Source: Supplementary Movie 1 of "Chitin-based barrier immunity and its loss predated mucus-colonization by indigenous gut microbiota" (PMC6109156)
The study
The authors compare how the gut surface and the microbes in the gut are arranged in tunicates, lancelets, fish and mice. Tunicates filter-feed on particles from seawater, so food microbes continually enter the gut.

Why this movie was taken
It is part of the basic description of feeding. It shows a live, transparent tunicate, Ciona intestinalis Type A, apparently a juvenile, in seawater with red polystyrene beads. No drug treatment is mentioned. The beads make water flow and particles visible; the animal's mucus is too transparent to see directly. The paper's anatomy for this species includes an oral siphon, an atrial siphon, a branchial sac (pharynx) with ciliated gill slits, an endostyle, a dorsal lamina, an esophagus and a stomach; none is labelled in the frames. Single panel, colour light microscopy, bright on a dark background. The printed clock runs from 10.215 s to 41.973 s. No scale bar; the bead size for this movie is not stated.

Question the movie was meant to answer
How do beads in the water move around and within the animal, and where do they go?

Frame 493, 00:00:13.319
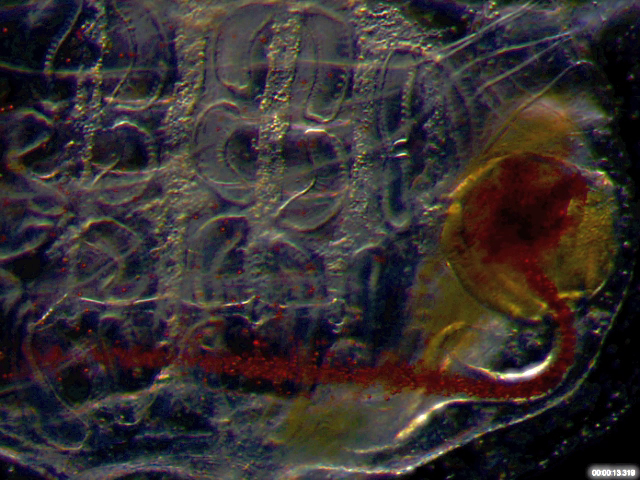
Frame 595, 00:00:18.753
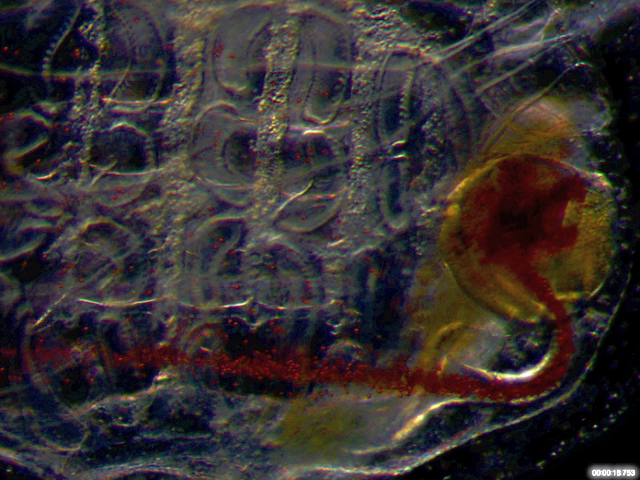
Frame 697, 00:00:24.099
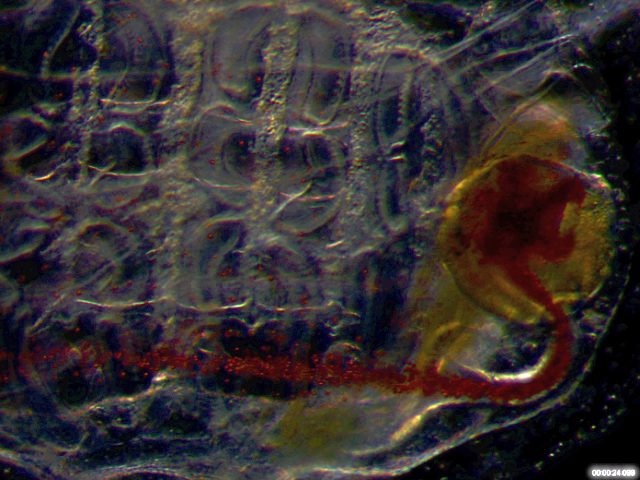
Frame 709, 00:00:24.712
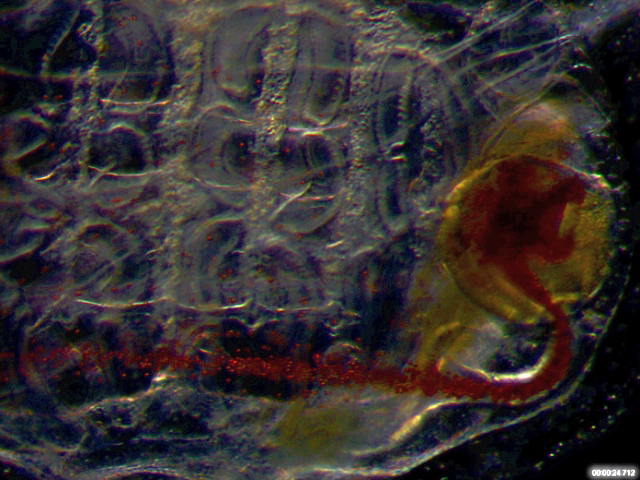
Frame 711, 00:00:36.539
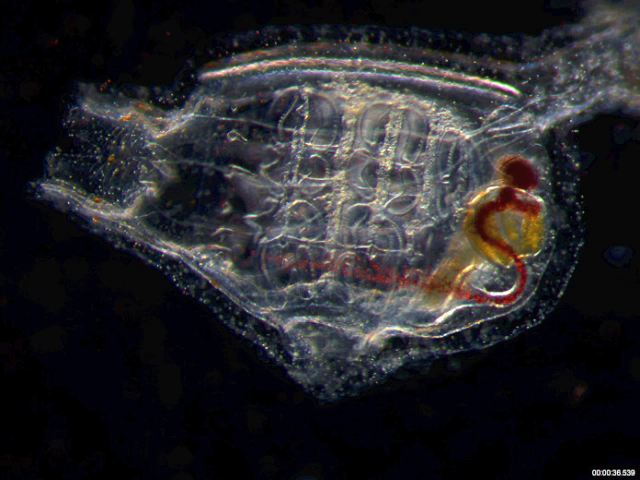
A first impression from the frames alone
The stomach load grows a lobe that curls back like a folding rope, with no wall squeezing. Seen: a sloping margin becomes a deep notch as a blunt lobe extends, persists and then hooks toward the incoming strand. The upper margin, the bulk of the mass and the stomach outline barely change. The lobe's width is roughly comparable to that of the incoming strand. Inference: the apparently solid mass may be a coiled mucus-bound cord, folding because it is fed in faster than it leaves, rather than a stirred bolus. Local ciliary shear is the main alternative. The notes describe the lobe but not the coil reading. The square corners of the margin may partly be video compression, so the overall shape change is safer evidence than the fine outline.

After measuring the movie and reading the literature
Stored bead load reshapes in sea squirt stomach
In one young sea squirt, one edge of the bead-filled load in the stomach swells into a lobe and curls back while the stomach wall stays still; the authors already state that the swallowed mucus rope often coils there, and the movie does not show what bends it.

First, what could not be shown. The test the folding idea most needs, cord material running into the lobe, came out against it: where the cord joins the load, texture moves left, away from the lobe, and the band between junction and lobe moves left and down. Outflow, three-dimensional layout and ciliary beating were not measurable.

The observation itself is real, in 1 lobe of 1 animal, seen in 1 of 3 recordings of Movie 1. For about three seconds the lobe region barely changes; then it fills from about 190 to 680 px by frame 691. The edge moves 19-26 px at rows 239-253 while the margin above moves 2 px or less, after drift removal. A small notch was already there at the start. The lobe soon stopped extending sideways, then moved down toward the incoming strand and ended as a C-shaped band.

While the lobe grew, the core, left and top of the load and a wall reference stayed at 0.16 px/s or less per axis; the lobe moved at 1.3-1.7 px/s. A known 1 px/s shift injected into these load boxes, dark core included, was recovered. This argues against wall squeezing and whole-load rotation. But the lower edge of the load also moved, left at 0.87 px/s, so a local turn of the lower right part is present.

The cord kept advancing in 8 of 8 time blocks, so the first reader's refuting case, growth without feeding, did not occur. Yet feed speed hardly tracked lobe growth (r=0.31), and the cord did not slow at entry in the block of fastest growth. A rough area budget fits storage of new cord: lobe gain 506 px, load gain 500 px, cord fed about 490-840 px with an assumed width.

The likeliest reading is an intact cord being coiled as it is stored. Much of that confidence comes from the paper and from another recording in the file, where a curved cord crosses the stomach. Whether push or cilia bends it is open.

The source paper already states the conclusion: the cord is 'temporarily stored' and 'often coils until it enters the intestine', with the coil drawn; Fig. 1f shows a winding cord in faeces. The lancelet movie showed no similar lobe in 1 movie, but is another animal. Among papers opened, PMC8790370 says only that the ascidian net is rolled into a string and digested. What remains is one time course, of low interest. Classical ascidian papers outside the open collection were not searched.

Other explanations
1. Ciliary drag turns the lower-right part of the load: about 40% as main force. For: motion runs down the right edge and left along the bottom, a local clockwise turn; the stomach is ciliated (Fig. 1). Against: the margin just above the lobe does not move. Cilia were not imaged. Compatible with an intact cord being coiled.
2. Load is a cohesive lump whose edge deforms, with no cord left inside: about 20%. For: the cord cannot be traced inside it. Against: visible cord in the other recordings.
3. Whole-load rotation: under 5%; core, left and top are still and the injected-motion control works in each.
4. Wall contraction: about 5%; wall reference at drift level.
5. Drift, focus or compression: under 5%; edge moves about 19-26 px after drift removal.
6. Loose beads spilling out: about 10%; the edge stays sharp and rounded.

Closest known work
PMC6109156 (source, opened) is nearest: same animal, states and draws cord coiling and storage in the stomach. Left as new: only a time course of one lobe and local speeds.
PMC8790370 (opened): review; the ascidian net is rolled into a string and digested; no stomach coiling in the passages read.
PMC9324947 (opened): Ciona juveniles fed beads, fixed and counted; no live cord movement in the passages read.
PMC4008424 (opened): gut VCBP expression; nothing relevant in the passages read.
PMC13682894 (search listing only): rotating crystalline style of molluscs; different structure.
PMC5827265, PMC4757023 (search listing only): chitin-rich mucus in Ciona gut.

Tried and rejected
Tip-minus-notch distance: windows mixed the old step with the lobe. Strand width by horizontal slices: unreliable because of tilt, so no thickening claim. Red-mask changes in the wide recordings (0.16 and 0.06) were not calibrated against segmentation noise there, so 'no lobe' rests on inspection. Slowing at the stomach entry, used in my first draft as support for push-folding, is withdrawn as such: absent in the block of fastest growth, and measured on a fixed path while the strand drifts left. 'The bulk is still' is narrowed, because the mass bottom moves. Feed-growth correlation was weak (r=0.31).

